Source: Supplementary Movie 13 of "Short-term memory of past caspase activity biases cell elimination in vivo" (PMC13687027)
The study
The authors use live imaging and optogenetics in the Drosophila pupal notum, a single-layer epithelium on the back of the thorax, to ask what decides whether a cell with active caspases dies, by being extruded from the tissue, or survives.

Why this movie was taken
It tests one possible way that mild caspase activation could act on cells, through the cytoskeleton. The pupa, about 20 h after pupal formation, expresses optoDronc (a blue-light-activated initiator caspase, Caspase-9 type) under pnr-Gal4, which covers most of the notum. Greyscale is sqh::mKate, which tags the myosin II regulatory light chain, so brighter means more myosin II. The cyan box labelled "optoDronc pulse" marks the region given a short, sublethal blue light pulse; the rest of the field was not targeted. Single panel, a projection of a confocal z-stack. Notum movies in this paper usually have anterior to the left and include the midline and large bristles (macrochaetae). The printed clock runs from 2 to 118 min, about 2 min per frame. The scale bar length is not stated in the text available.

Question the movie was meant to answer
Does myosin II level or distribution differ over time between the pulsed region and the rest of the tissue?

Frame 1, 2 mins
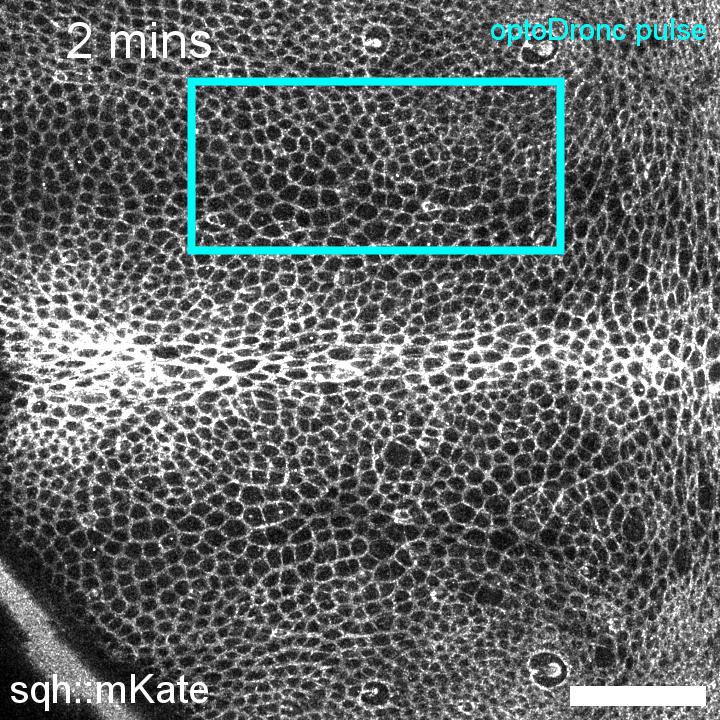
The notum at this stage is a single sheet of epithelial cells held together by adherens junctions, and the myosin II lining those junctions pulls on actin to set cell shape and tension. When a notum cell dies, it is normally squeezed out of the sheet. In other work here, caspase activation precedes extrusion, the apex starts to shrink as caspases disassemble microtubules, and a myosin II ring builds up only in about the last 10 of some 30 minutes (PMC9233712). Some cells with active caspases nevertheless survive. Here optoDronc, which clusters and activates in blue light, gives one patch a sublethal dose, to ask whether mild caspase activity alters contractility without killing.

At the start, junctional myosin outlines nearly every cell, in the patch as elsewhere. The strongest pattern is anatomical: cells along the midline carry far more myosin, especially anteriorly, and many are stretched along the anterior-posterior axis, probably reflecting high or oriented tension there. The pulsed patch lies lateral to this band, between midline and macrochaetae, where cells are rounder and myosin is modest. Its low level resembles that of the unpulsed mirror-image flank, so it reads as regional baseline rather than a caspase effect. That opposite flank, with its matching bristles, is the fairest control. I see no clear cluster of constricting cells in the patch.

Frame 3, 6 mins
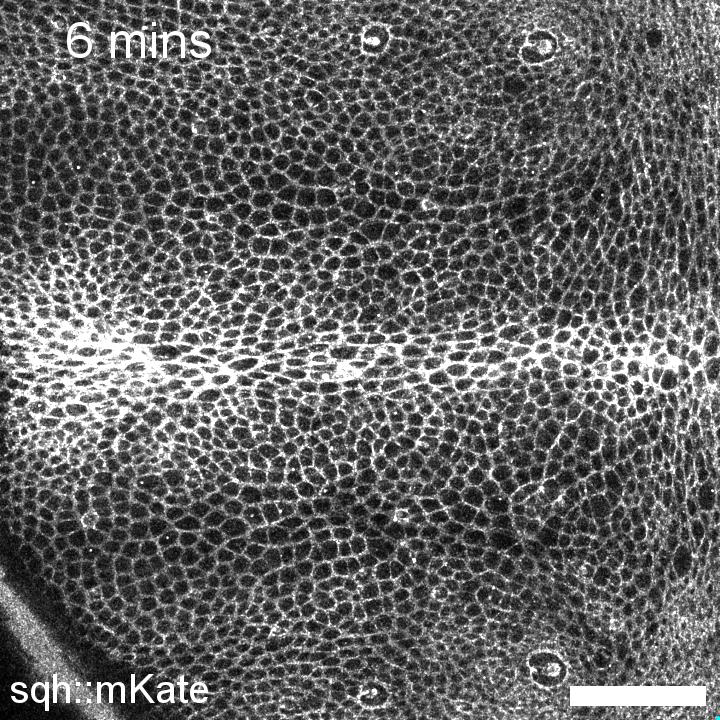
The pulsed cells have not visibly changed their contractility. Myosin II still outlines their junctions at about the same modest level, and neither the unpulsed opposite flank nor the myosin-rich midline has diverged from them. Four minutes is probably too short to exclude a caspase effect: active Dronc must still switch on effector caspases, which must then cleave enough substrate to alter the cortex. In other work, cell extrusion in this tissue takes about 30 minutes (PMC9233712).

The small, strongly outlined cell within the patch keeps its size and place, and similar ones sit on the unpulsed flank. They are probably bristle-lineage cells rather than cells beginning to extrude. Near the lateral edge of the patch, one cell gains a brighter cortex and a wider apex by 6 min, which could be the start of mitotic rounding.

Ordinary tissue turnover continues. On the opposite flank, several cells away from the midline, a large, rounded cell at 2-4 min is split by 6 min into smaller cells separated by new borders. This fits mitotic rounding followed by division, which remodels junctions locally without caspases.

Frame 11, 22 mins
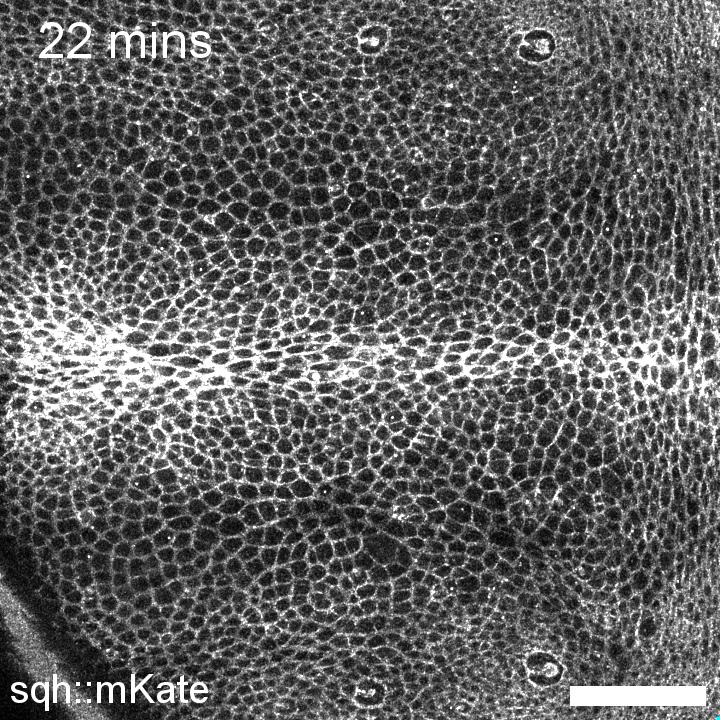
Twenty minutes into the recording, the pulsed cells still show no patch-wide myosin response that sets them apart. Junctional myosin II on both flanks remains a fine, fairly even mesh, with mean signal equal to within about 1%, and the strong midline-to-flank difference persists. Midline and flanks have all dimmed by only a few per cent since the start, as gradual bleaching would do.

What does change is single cells. Near the lateral edge of the pulsed patch, one cell rounds up by 12-16 min with a conspicuously myosin-rich cortex and a dark interior, then shrinks to about half that apical area by 22 min, its outline now an uneven, bright crescent. A sensory organ precursor or its daughter entering and leaving division would do this; in other work these cells differ from their neighbours in apical shape and myosin (PMC5769646). An extrusion would also shrink, and at this point cannot be excluded.

On the flank whose anterior edge is in view, a cell midway between the midline and the anterior macrochaeta expands from about 16 min until its apex is several times its neighbours' area. That is the opposite of extrusion, and probably mitotic rounding. Nearby, a small, strongly outlined cell becomes a looser, spotted cluster, which would fit a dividing bristle lineage, though identity is unproven.

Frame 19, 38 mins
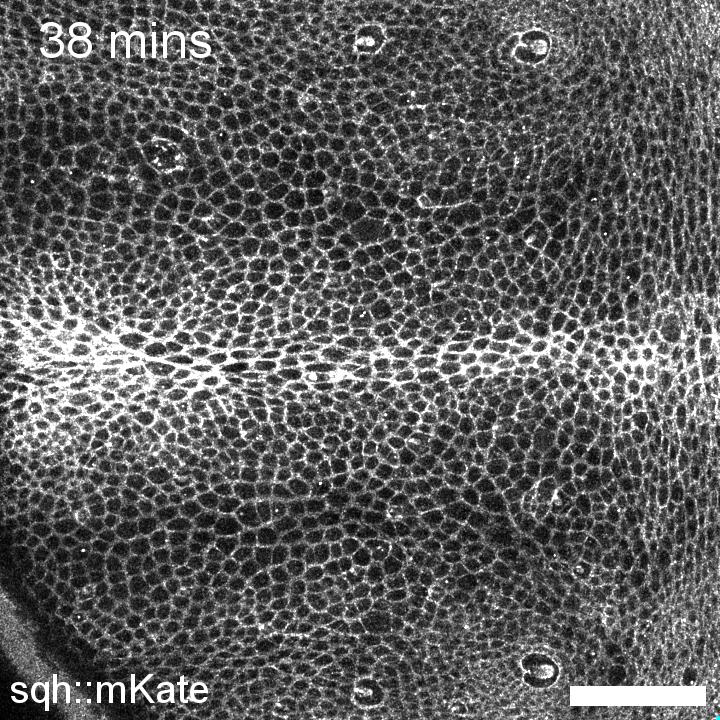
By nearly 40 minutes, still no patch-sized change in myosin II has appeared on either flank: the junctional mesh stays fine and even, with mean levels within about 4% of each other. The midline remains the strongest contractile domain. All regions continue to dim slowly together, the midline included, which points to bleaching rather than relaxation.

The most contractile event is local. Just outside the anterior edge of the pulsed patch, about two cell widths away, a patch of small, speckled apices is replaced from about 24-32 min by one large, rounded profile. By 38 min a continuous myosin-rich ring, more than two ordinary cells wide, encloses it, joined to the surrounding junctions and holding bright specks. A ring shared by many neighbours is what the late phase of extrusion, or the sealing of a small gap left by lost cells, would build; it is too large for an ordinary bristle-lineage cell. It has not yet begun to close.

Divisions occur on both sides. The greatly enlarged cell seen at 22 min is split into smaller cells by about 32 min. At roughly the mirror position, within the medial part of the pulsed patch, another cell swells from about 26 min and is still wide at 38 min, and by 36-38 min a rounded one appears beside the posterior midline; both are probably entering mitosis. In the same patch, the cell that rounded earlier persists as a small, myosin-rich apex, favouring a bristle lineage over extrusion.

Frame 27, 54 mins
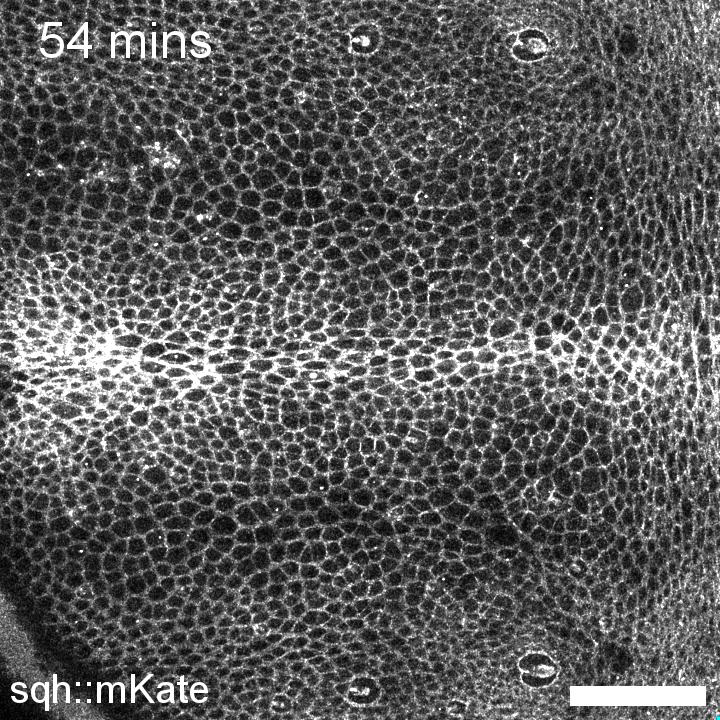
The epithelium now closes a myosin ring. Just anterior to the pulsed patch, the large ring holds its size until about 42 min, then constricts fast: its enclosed area falls to roughly half the 40 min value by 48 min, to a third by 50 min, and no opening is left by 54 min, only a compact knot of bright myosin. Its rim brightens as it shrinks, and the neighbouring cells draw in around it. This fits purse-string closure, as in late extrusion or the sealing of a gap left by lost cells, and argues against an ordinary division, which would leave two cells. Whether caspases triggered it cannot be told: it lies just outside the pulsed box, though pnr-Gal4 probably expresses optoDronc there too. Bright spots anterior to it persist at 46 min where junctions vanish, so those probably lie beneath the sheet, as debris or haemocytes would.

Broader contractility is unchanged. Both flanks keep a fine junctional mesh, with mean levels within about 5%, and the midline remains the most myosin-rich domain. The abrupt loss of outlines on both anterior flanks at 46 min was a depth shift, since the same mesh is back at 48 min; real junctions would be unlikely to dismantle and rebuild that fast.

Division probably continues: the swollen cell seen at 38 min between midline and bristles has been replaced by ordinary-sized outlines, and large, dark cells now sit behind the posterior macrochaetae on both sides.

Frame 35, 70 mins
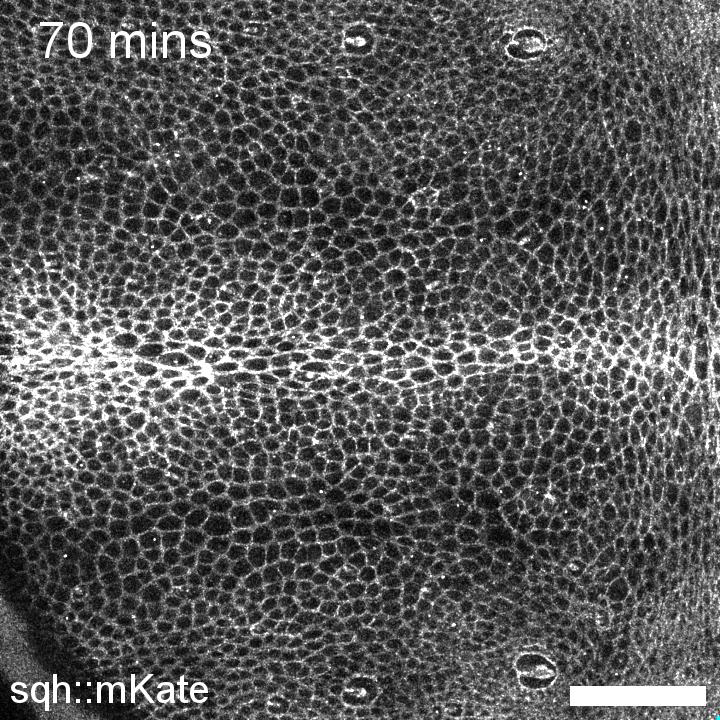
Just past an hour, the pulsed tissue still shows no clear regional rise or loss of myosin II. Both flanks keep a similar fine junctional mesh and the midline stays strongest. Since the start, signal has fallen about 11% in the pulsed region and 16% in its mirror region, a difference small enough to come from uneven bleaching or depth.

Where the ring closed anterior to the patch, the bright knot thins after 60 min and the surrounding cells now meet in a rosette, their borders pointing to one spot. The sheet there is continuous, so the tissue has sealed the site.

Even the most myosin-rich tissue can make room for division. Beside the anterior midline, on the flank with the visible tissue edge, one cell is already swollen at 56 min, stays wide until 64 min, and by 66 min is replaced by two similar rounded cells side by side. That is the outcome expected of mitotic rounding and division.

The pulsed patch also hosts such events. Beside its small, bright-edged cell, a wide cell at 56-60 min gives way to a cluster of two or three small, strongly outlined cells at 64-66 min, with myosin-rich borders between them. A dividing bristle lineage is the likeliest reading, and the cluster has not closed to a point as an extrusion would.

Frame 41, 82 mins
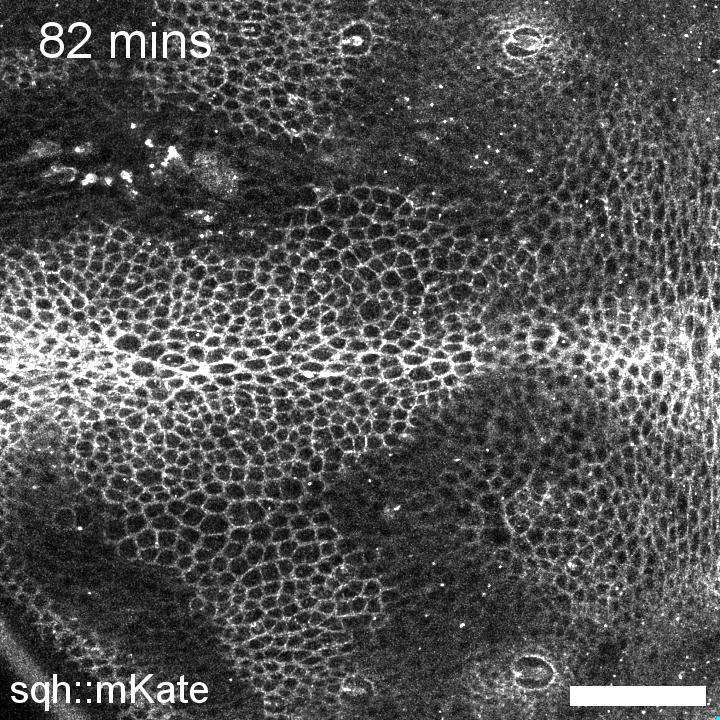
The epithelium is still intact and shows no regional myosin II response to mild Dronc activation. Junctional outlines vanish over broad areas of the flanks at 72, 78 and 82 min, but the same mesh is back at 74 and 80 min, so the imaged depth is slipping off the junctions rather than cells dismantling them. At 80 min, the last usable comparison, both flanks carry a similar fine network and the midline stays strongest. The 82 min gaps affect both flanks and should not be read as myosin loss.

These slips expose what lies off the junctional plane. On the anterior flank opposite the visible tissue edge, myosin-rich clumps reappear in nearly the same places each time, amid faint anterior-posterior streaks, perhaps underlying muscle. Some lie beneath or beside the spot where the ring closed, where remains of extruded cells would be expected, but others farther anterior were already present at 46 min, so not all can come from that event. By 82 min a large, rounded, faintly labelled body sits beside the clumps, possibly a haemocyte near extruded-cell debris.

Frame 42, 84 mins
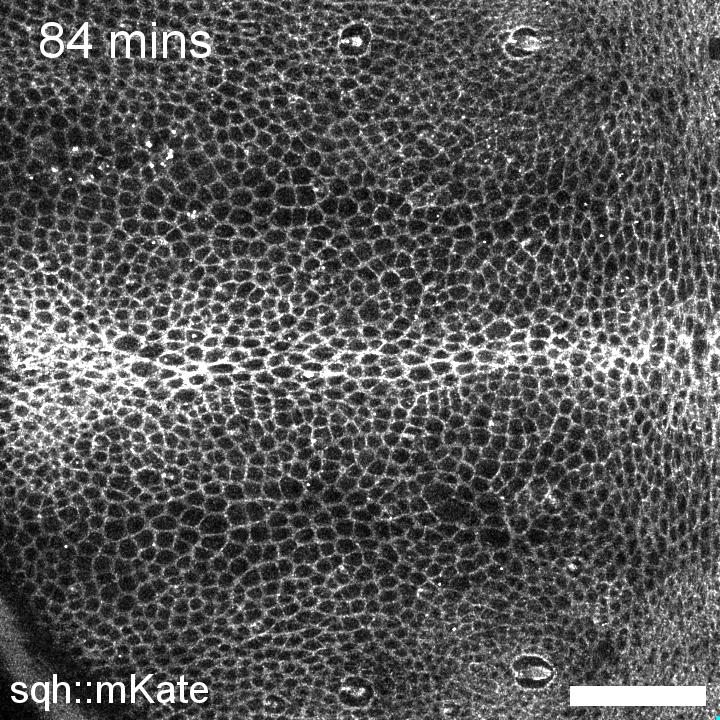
The epithelium, and the myosin II along its junctions, was intact throughout. At 84 min a continuous mesh again covers both flanks, including areas blank two minutes earlier, which confirms that the 82 min gaps came from imaging depth. With both flanks readable, neither shows a regional gain or loss of myosin II or a cluster of shrinking, ringed cells, and the midline remains strongest. Mild Dronc activation therefore still has no contractile effect visible by eye, though a small one would need measurement.

On the anterior flank opposite the visible tissue edge, intact cell outlines now span the myosin-rich clumps, which shrink to scattered points, and the large faint body is no longer visible. This strengthens the case that they lie beneath the epithelium, as haemocytes or debris would.

On the other flank, between the midline and posterior macrochaeta, several cells have unusually wide, dark apices. One was already wide at 80 min, so it did not swell suddenly; mitotic rounding is possible but unproven. Another, nearer the macrochaeta, has been broad and dark since 2 min, too long for a mitosis.

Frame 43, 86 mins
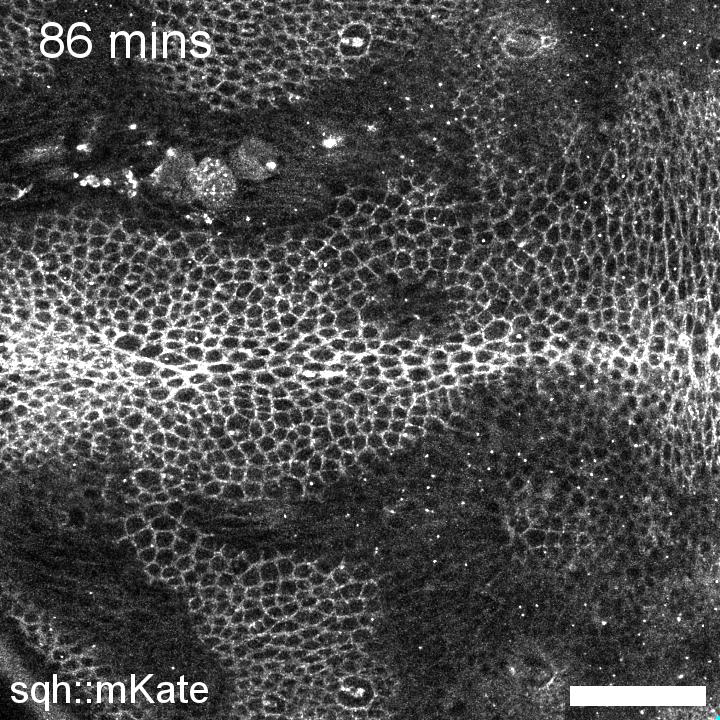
The epithelium has probably not changed, but the imaged depth has again slipped beneath it on both flanks, this time revealing more of the tissue below. Junctional myosin II vanishes with sharp borders in two minutes, while adjoining cells keep their shapes without recoiling or constricting, which argues against real dismantling. The midline stays in plane and myosin-rich. With so much of both flanks missing, this frame cannot test the caspase effect.

Under the anterior flank opposite the visible tissue edge, three rounded bodies now lie together, each spanning two to three epithelial cell widths. One is packed with myosin-positive specks and two are smoother, with clumps beside or within them. Their size and position suggest haemocytes, perhaps carrying engulfed debris, though fat-body cells are possible. The single body seen at 82 min may therefore have been one of a group.

Fine anterior-posterior streaks now appear beneath both flanks, strengthening the case for developing longitudinal flight muscle.

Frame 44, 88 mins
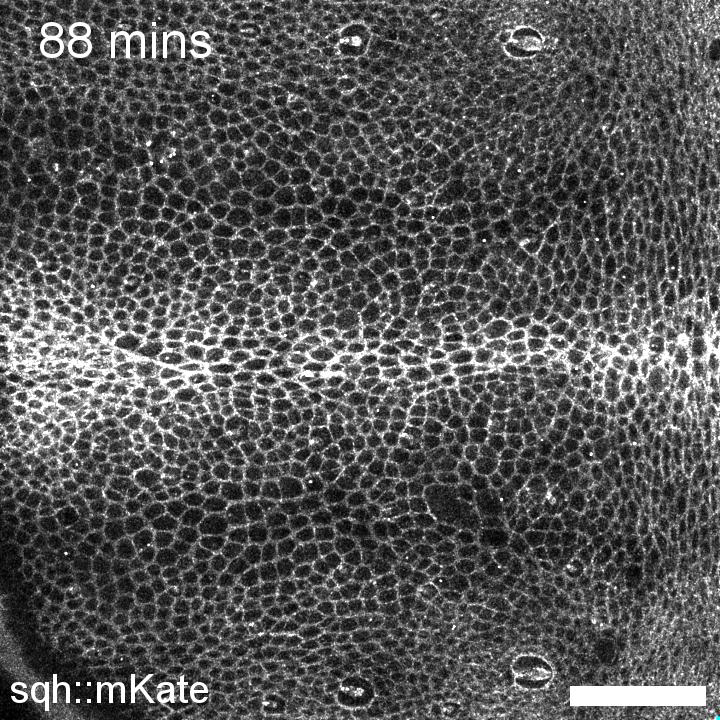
The epithelium was intact all along. At 88 min its myosin II mesh again runs unbroken across both flanks, including the areas missing two minutes earlier, so those sharp-bordered gaps were slips in imaging depth. Real junctions could hardly rebuild so completely, with ordinary cell shapes, in that time.

This frame restores the flank comparison. Both flanks carry a band of somewhat wider cells with modest junctional myosin, grading into smaller, more myosin-rich cells toward the midline. Because the gradient is bilateral, it probably reflects normal regional tension rather than caspase activity, and I see no patch-sized change or group of constricting cells.

Epithelial cells now cover the site of the three rounded bodies, leaving only a few bright points, as expected if those bodies lie beneath the sheet.

On the flank with the visible tissue edge, one cell between the midline and posterior macrochaeta has an apex several times its neighbours' area. Cells at this site were already wide at 80 and 84 min, so the enlargement has built up over several minutes, as mitotic rounding would; a second cell beside it is also widening.

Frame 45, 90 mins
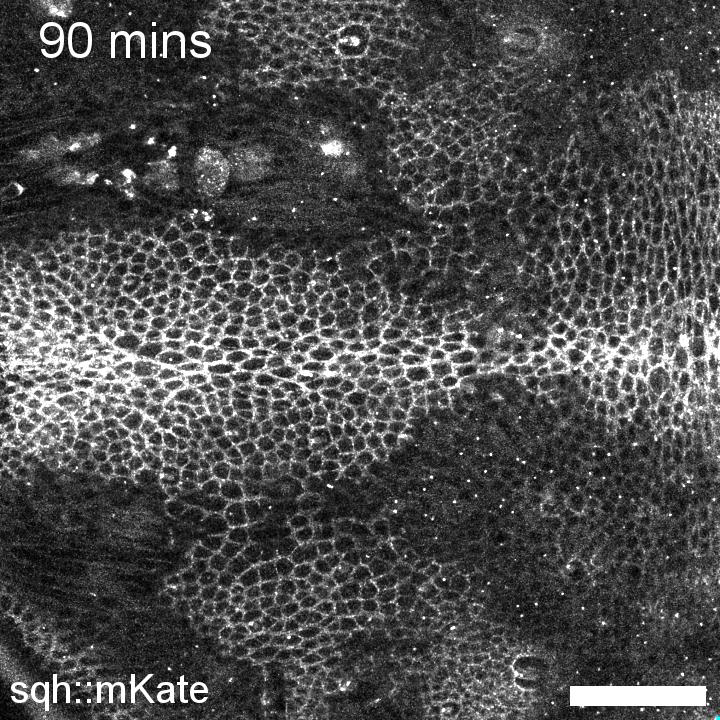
The notum epithelium has most likely stayed intact, and imaging depth has again slipped off its junctions across much of both flanks. Cells along the borders of the gaps keep their shapes, and the elongated, myosin-rich midline cells are recognisable from 88 min, with none of the recoil expected if tension-bearing junctions had really failed. The patchy loss now reaches the posterior midline, so this frame cannot compare pulsed with unpulsed tissue. It also hides the greatly widened cell between the midline and posterior macrochaeta on the flank with the visible edge, leaving its suspected mitosis unresolved.

Beneath the anterior flank opposite that edge, an oval body packed with myosin specks is again distinct, beside paler bodies and bright clumps. Such a group reappearing after four minutes suggests fairly settled cells, perhaps haemocytes that have engulfed debris, although fat-body cells remain possible. Another bright clump lies farther posterior. Anterior-posterior streaks again run beneath both anterior flanks, consistent with developing flight muscle. The posterior gap on the visible-edge flank shows scattered points without such streaks, so it probably samples a different layer.

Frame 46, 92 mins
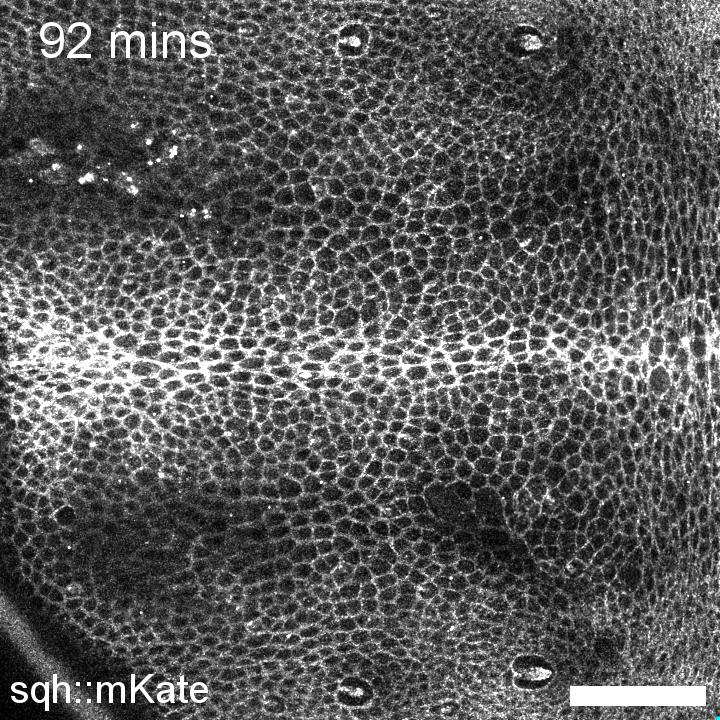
The epithelium was continuous beneath the 90 min gaps: its junctional myosin II mesh is back across most of both flanks and along the posterior midline, with ordinary cell shapes and no sign of recoil. Both anterior flanks still hold a dim area where outlines fade gradually. On the flank with the visible tissue edge, faint cells can be followed into it, so this is better read as partial loss of focus than weakened contractility.

Where junctions are sharp, the flanks match. I see no regional myosin change or group of constricting, ringed cells, so a caspase effect on contractility remains undetected by eye.

Epithelial outlines now cover the sites of the speckled oval body and the more posterior clump, again placing both beneath the sheet, while the more anterior clumps still show through.

Between the midline and posterior macrochaeta on the visible-edge flank, the two cells that were widening at 88 min are both still broad and now lie side by side. Lost focus blurs their far borders, but their near borders are sharp, so their size is real and mitotic rounding is likely; neither shows a dividing wall yet.

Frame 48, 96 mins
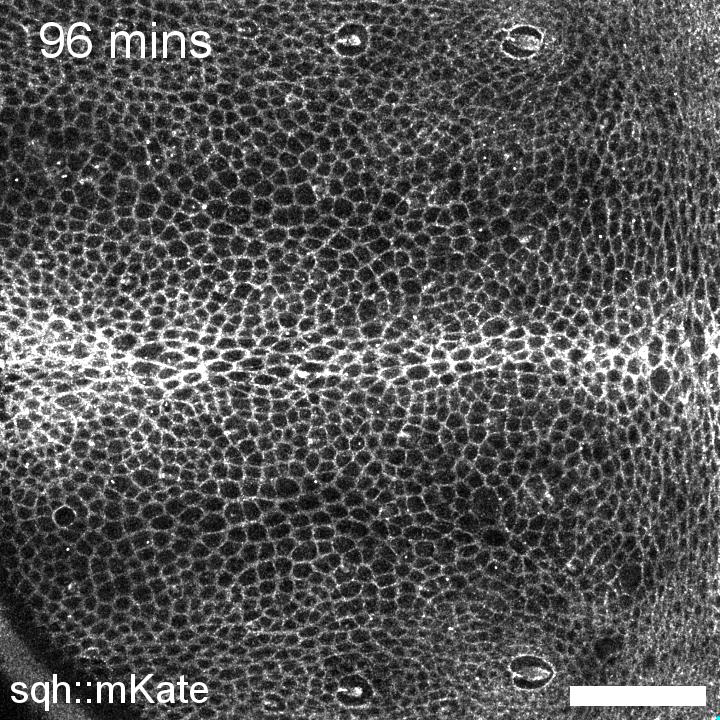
The epithelium remains continuous: by 94 min a sharp junctional myosin II mesh fills both anterior flanks, including areas that were dim at 92 min, and it persists at 96 min. This restores a fair flank comparison more than 90 minutes into the recording. Both sides again show modest, even junctional myosin, with mean levels within about 6%, and no patch of brightened, weakened or collectively constricting cells. Mild Dronc activation still has no visible contractile effect.

One cell near the visible tissue edge now stands out, with a nearly circular, myosin-rich cortex around a dark interior. It had an ordinary outline at 84 min; its apical area is steady from 92 to 96 min while its rim becomes brighter and rounder. An extruding cell should shrink, so mitotic rounding is more likely, perhaps in a bristle-lineage cell.

Of the two broad cells between the midline and posterior macrochaeta, one is crossed by new borders at 94 min and by 96 min is replaced by several small, clear outlines, while its neighbour stays wide in the same sharp focus. Division is therefore the better explanation for the change.

